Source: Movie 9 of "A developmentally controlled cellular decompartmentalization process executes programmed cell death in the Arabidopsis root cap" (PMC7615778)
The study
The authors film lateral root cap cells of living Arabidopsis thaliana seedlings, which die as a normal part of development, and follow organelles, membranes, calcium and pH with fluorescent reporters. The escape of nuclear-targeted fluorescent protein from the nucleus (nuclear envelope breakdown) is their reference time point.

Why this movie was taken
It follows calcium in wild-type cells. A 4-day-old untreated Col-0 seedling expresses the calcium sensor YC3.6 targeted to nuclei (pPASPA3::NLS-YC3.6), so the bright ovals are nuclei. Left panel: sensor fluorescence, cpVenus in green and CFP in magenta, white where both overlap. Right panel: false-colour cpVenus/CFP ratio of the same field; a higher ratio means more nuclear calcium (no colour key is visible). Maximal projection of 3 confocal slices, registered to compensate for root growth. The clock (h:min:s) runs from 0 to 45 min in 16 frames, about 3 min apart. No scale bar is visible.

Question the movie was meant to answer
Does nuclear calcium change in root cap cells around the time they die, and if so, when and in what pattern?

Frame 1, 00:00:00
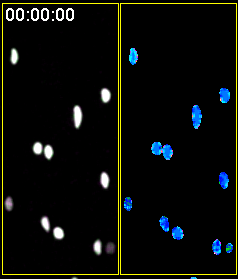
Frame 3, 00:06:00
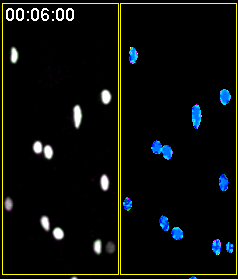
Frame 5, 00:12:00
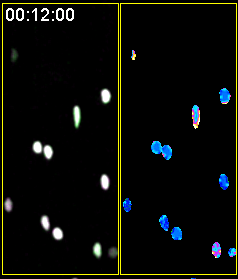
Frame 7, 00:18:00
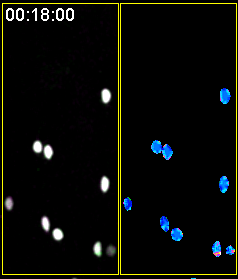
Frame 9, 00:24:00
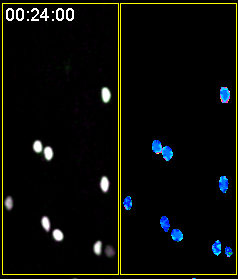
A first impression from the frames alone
Steep single-cell nuclear calcium rise precedes loss of nuclear containment in both dying cells. Seen: the first nucleus is near rest at 6 min, at the top of the ratio scale but sharply outlined at 9 min, and mostly emptied at 12 min. The elongated nucleus is at rest at 9 min, high-ratio but contained at 12 min, and gone as a compact object at 15 min. Both cells that died show this sequence, and none of the nine survivors shows a scale-topping rise. Inference: a calcium surge begins minutes before nuclear envelope breakdown, so it could be a trigger, or an early sign that calcium stores or the plasma membrane are failing. With 3-min sampling, the onset-to-breakdown interval is known only to be under about 6 min.

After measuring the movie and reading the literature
Calcium jumps minutes before root-cap nuclei burst
In both of the two root-cap cells that die in this movie, the nuclear calcium signal jumps in the one frame (3 minutes) before the nucleus loses its contents, as the paper itself reports and counts in 26 cells.

Whether calcium triggers death is untested here: nothing in this movie blocks the rise, and no calcium-insensitive sensor or independent envelope marker is shown. What is seen is an order of events in two cells.

Two of two dying cells show a sensor change one frame before the nucleus empties. In the uppermost cell the cpVenus/CFP ratio of unclipped pixels sits at 1.10-1.22 and reaches 2.55 at 9 min; in the elongated nucleus it sits at 1.03-1.06 and reaches 1.49 at 12 min. One frame later they keep under a fifth and about 3% of their cpVenus. At its peak the first nucleus has lost 58% of its CFP but 10% of its cpVenus, as expected for a calcium-driven FRET change and opposite to acid quenching of cpVenus.

None of six bright survivors exceeds 1.18 times its own median, while the dying cells reach about 2.2 and 1.4. The second cell is the weaker case. Summed over the whole nucleus, clipped pixels included, it rises only 1.21-fold, and a dim survivor reaches 1.29; in one intensity window that survivor reaches 1.41. The core of the second nucleus is clipped in both displayed channels, which hides part of its rise and makes it look blue. 'Scale-topping' fits the first cell only.

In the smb-3 calcium movie, 12 nuclei could be followed from the first frame. Two jump (0.80 to 1.29; 0.89 to 1.25) and then fade with a falling ratio; the other ten persist without a step above 0.10. This is mutant tissue, not a second wild-type sample. The wild-type pH movie shows the displayed pH ratio falling before nuclear loss in three nuclei.

The source paper reports all of this: a sharp transient most often 3 min before envelope breakdown, in 19 of 26 cells, citing this movie; Figure 4A, C and E show, plot and time it, with some cells at -6 and some at 0 min; the movie legend states it. The five extra traces in Supplementary Figure S4 could not be opened. Mitochondria leak at about the same -3 min, so order alone does not single out calcium. Drugs that raise calcium and acid together kill differentiated root cap cells, but CCCP does not in smb-3; the authors could not separate the ions and call cause and consequence hard to discern. A review and a commentary repeat the finding.

The observation is confirmed in two of two cells and is already published. Nothing is left as new.

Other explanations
1. Acidification artefact (3%): acid quenches cpVenus more than CFP (established knowledge) and would lower the ratio. It may explain the later fall in Movie 11 to 0.20-0.34. Not excluded by a control sensor.
2. Early leakage or low-signal noise (3% for A, 10% for B): leakage should lower both channels together; A loses 58% CFP v 10% cpVenus, B 32% v 17%. Dim survivors reach B's level by noise, but bright ones do not (max 1.18).
3. Display clipping as cause of a false rise (<1%): it pulls the ratio to 1; B's rise survives in mid-range windows (1.40-1.42).
4. Focus drift or bleaching (<1%): neighbours constant in the same frames.
5. Concerning cause only, about 50%: calcium rise as a symptom of failing mitochondria or membranes. The paper puts mitochondrial leakage at the same -3 min (n=27, Fig 1I).

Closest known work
Nearest: PMC7615778 (source, opened): same movie, same claim, larger n, causality discussed. Nothing in the observation is left as new. PMC11530775 (review, opened): restates that calcium and acid rise before organelle breakdown in this tissue as candidate death signals. PMC10980337 (commentary, opened): restates it more strongly ('necessary and sufficient'); the source passages I read support sufficiency only. PMC13017929 (not opened): calcium and acidification in incompatible pollen, a different system.

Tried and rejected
Survivor with a comparable jump: none among six bright ones (max 1.18); dim s9 overlaps cell B in one window and in whole-nucleus sums, with no loss of the nucleus. Clipping as a source of a false rise: rejected. Faint CFP-richer haze in cell B's place at 15 min (R 5,030, G 1,630): too near background to interpret. Nuclei fading without a prior jump in Movie 11: none among the 12 tracked. Movies 1 and 12 viewed, not measured. Supplementary Fig S4 image not openable.

